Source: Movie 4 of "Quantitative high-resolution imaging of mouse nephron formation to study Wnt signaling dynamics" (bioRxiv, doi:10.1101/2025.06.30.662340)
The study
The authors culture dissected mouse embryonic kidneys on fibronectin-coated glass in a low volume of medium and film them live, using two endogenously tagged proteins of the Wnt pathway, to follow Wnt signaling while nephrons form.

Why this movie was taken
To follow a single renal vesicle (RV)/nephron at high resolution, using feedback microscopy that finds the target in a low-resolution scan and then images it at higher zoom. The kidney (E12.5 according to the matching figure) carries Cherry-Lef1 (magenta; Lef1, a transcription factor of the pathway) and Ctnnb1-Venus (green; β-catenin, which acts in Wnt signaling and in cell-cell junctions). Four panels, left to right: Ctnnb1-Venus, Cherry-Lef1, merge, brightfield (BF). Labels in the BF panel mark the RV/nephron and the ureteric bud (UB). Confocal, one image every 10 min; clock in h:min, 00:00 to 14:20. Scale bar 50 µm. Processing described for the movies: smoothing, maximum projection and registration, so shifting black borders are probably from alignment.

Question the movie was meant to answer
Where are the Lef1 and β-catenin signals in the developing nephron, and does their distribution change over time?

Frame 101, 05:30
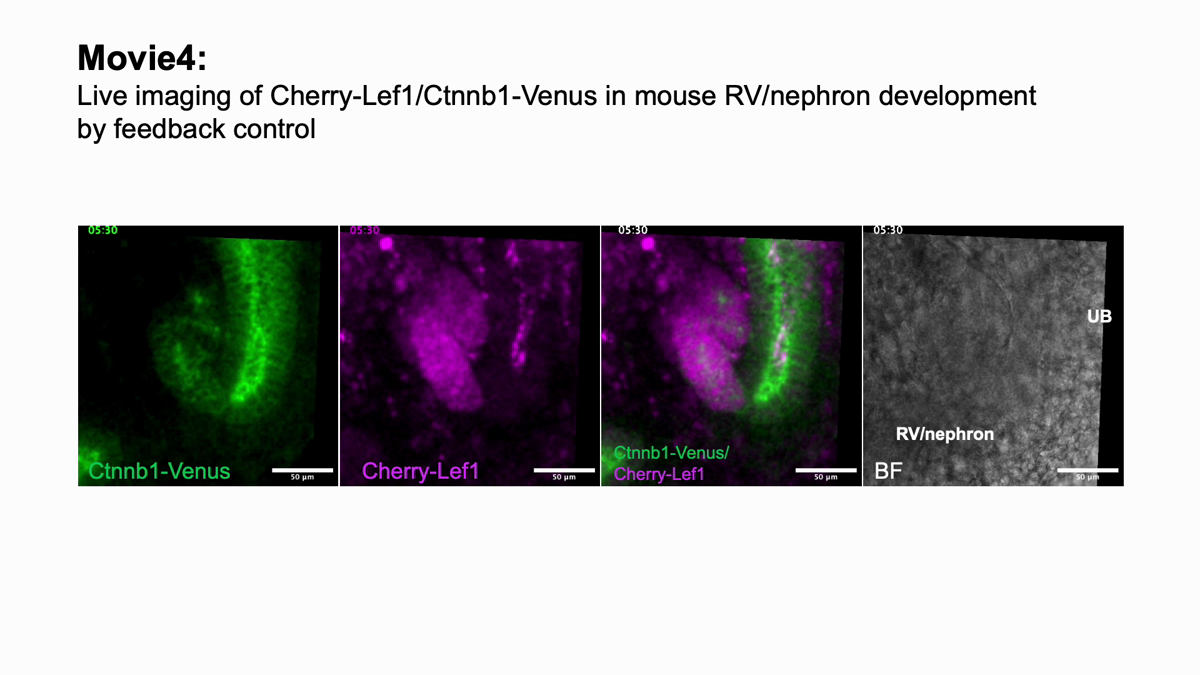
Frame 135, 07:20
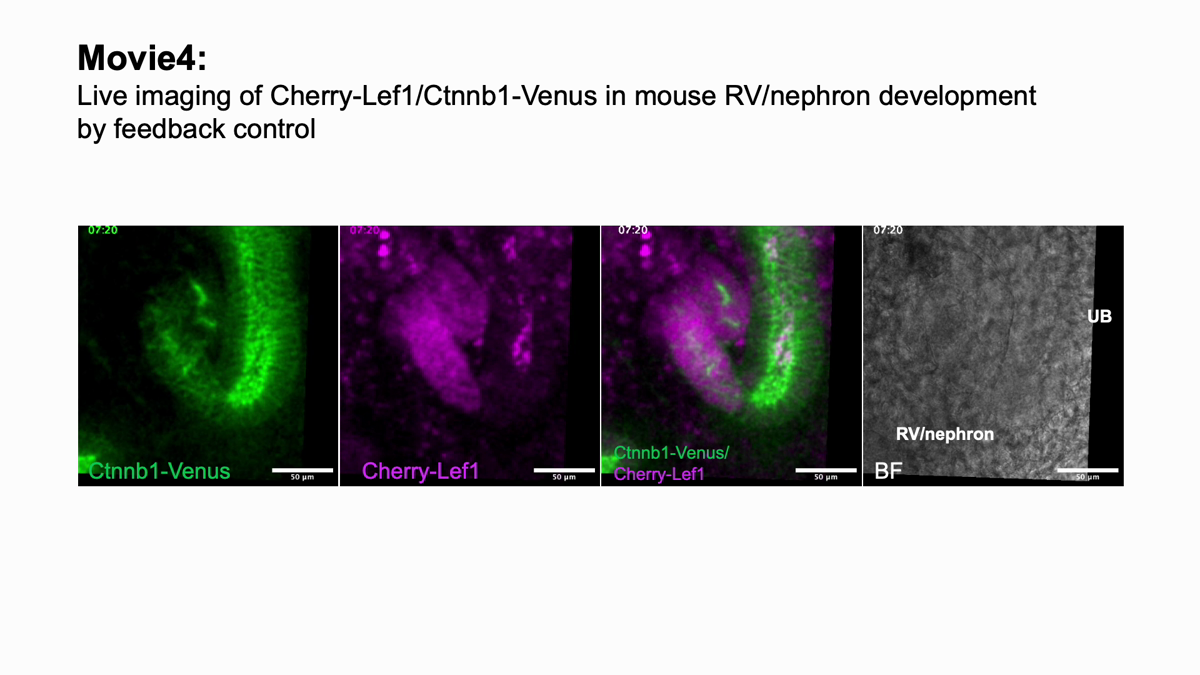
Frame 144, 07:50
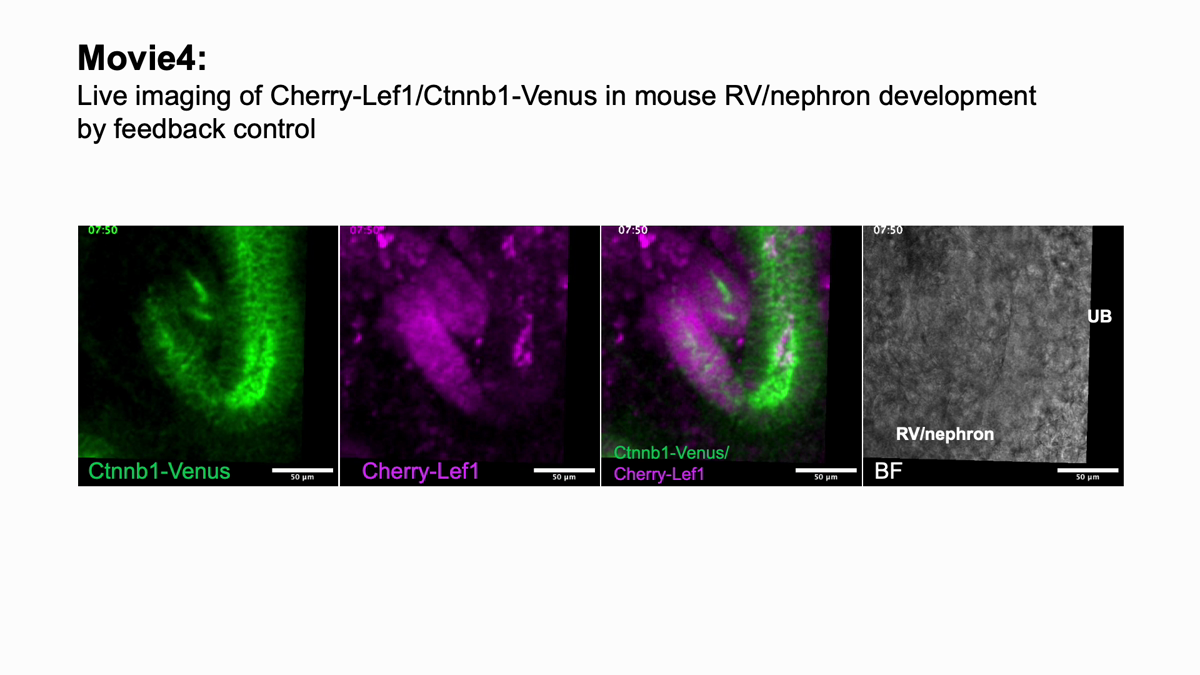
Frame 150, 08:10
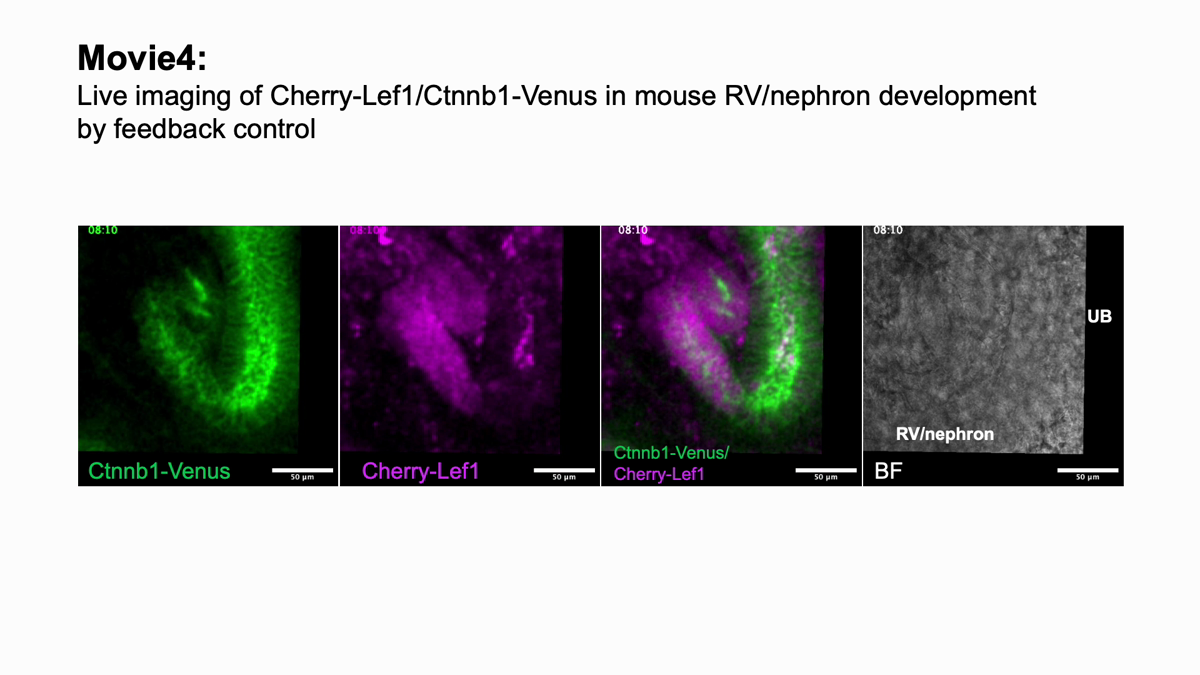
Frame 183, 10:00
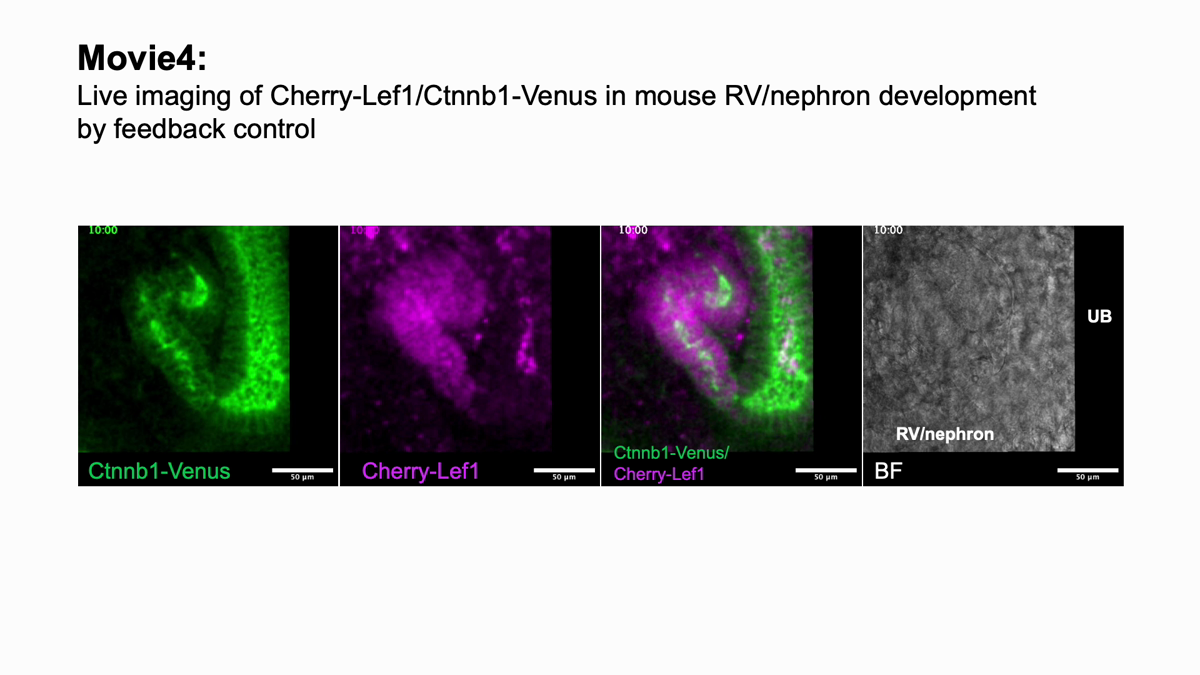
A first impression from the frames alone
Apical-type β-catenin lines arise at separate sites and link up later. Seen: a small β-catenin focus stands alone in the body from about 04:00 and resolves into two short strands by about 06:30–07:20. These join at about 08:20–08:40. The limb independently condenses its mesh into a core line by 10:00, and a spotted arch approaches the body's signal by 14:20. Inference: this nephron may build its lumen from several apical patches that later connect, rather than expanding one central lumen. Bending starts while the sites are still separate. In a projection, one twisted lumen could also look like several pieces.

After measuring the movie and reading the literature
Two separate junction spots join in one nephron
In the one cultured mouse nephron filmed closely, two β-catenin spots about 25 µm apart brighten, lengthen into strands and join within about six hours; whether they mark separate lumens was not tested.

What cannot be settled comes first. Whether these lines are separate lumens needs z-stacks, an apical marker or a dye-filled lumen, and the movie offers none. The claim kept is narrow: in one nephron, one pair of β-catenin spots joins (1 event, 1 nephron).

A nephron begins as a ball of cells that must build an apical surface and then one continuous lumen. The first reader proposed that apical-type lines arise at separate sites and link later. In the folding proximal body, two spots are visible by 02:40, about 25 µm apart, so one spot does not split into two. Both brighten and lengthen into strands over almost five hours. The dip between them is real: the saddle is 21-62% of the weaker spot through 07:50, against 80-100% along the continuous ureteric bud and at least 68% between limb-mesh peaks. From about 07:20 they approach, from 22 to 12 µm, and the saddle reaches 88% at 08:20; one hook remains. A dim image at 08:00 and later gain jumps do not explain this.

Several measurements go against the wider claim. Limb and hook are not linked by 14:20. The limb already has a brighter core at 02:00 and sharpens only modestly. Weaker peaks lie between the lower spot and the limb, so two is a minimum count, and that spot's early separation from the limb was not measured. The gap partly fills at 06:10 and reopens.

The likeliest explanation is apical junctions assembling at more than one site and connecting (about 50%). A single bent surface only partly captured in the blurred 24 µm projection, or patchy late arrival of β-catenin on existing junctions, as the paper's discussion allows, remain open. What drives the approach is untested.

Repetition is poor. Paired spots were seen in 0 of 4 nephrons in Movie 2, at a resolution that may hide them; 2 of 4 show an isolated bar that later connects and 2 of 4 extend mainly as one line. Movies 2 and 3 seem to be one kidney.

The paper describes a distal-to-proximal spread. Fig. 3b contains the strands without comment and the plots cover Lef1 only. The paper cites Yang et al. 2013 on de novo lumen formation in the nephron. I could not open it; from memory it includes additional de novo lumens. What is left as new is the live timing of one joining event.

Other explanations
1. One curved apical surface, only partly sampled by the 24 µm stack, brought together by folding (about 30%). For: the body is folding, B moves towards A, the later V is a hairpin. Against: the gap lasts about 5 h and a maximum projection would show a bright link within the sampled depth.
2. Patchy late arrival of β-catenin-Venus on an already continuous belt of earlier junctions (about 20%). For: the paper proposes afadin and K-cadherin junctions come first. Against: arrival would have to start at separate spots. Not separable here.
3. One focus splitting in two: rejected; B is as bright as or brighter than A at most times from 02:40 to 04:10.
4. Focus, gain or noise: rejected as the main cause.

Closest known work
Opened: only the source preprint. No other paper's full text was opened.
Nearest known result: Yang et al. 2013, Development 140:1774, 'De novo lumen formation and elongation in the developing nephron: a central role for afadin in apical polarity', reference 29 of the source. Not opened: two guessed PMC ids were unavailable, the DOI was refused, no PMC id verified. From memory, unverified, it reports Par3 microdomains before the lumen and elongation by extension plus additional de novo lumen generation. Same: several apical sites joining into one nephron lumen. Differs: fixed tissue with polarity markers.
Abstract opening only: PMC9753465, E-cadherin places apical initiation sites in mouse stem-cell cultures; same process, not nephron. PMC11550478, zebrafish lumen initiation from junctions; different tissue.
Left as new: live timing and spacing of one joining event in one nephron.

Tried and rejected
One focus splitting into two. Joining caused by the dim 08:00 image or later gain jumps. Gap no deeper than mesh gaps. Arch-hook linking by 14:20. Limb line appearing abruptly by 10:00. Paired foci in Movie 2: not resolved. Open-literature searches gave no direct nephron match. Not run for lack of calls: B-to-limb saddle before 07:00, matched strand/limb sharpness, Movie 3 nephron by nephron.

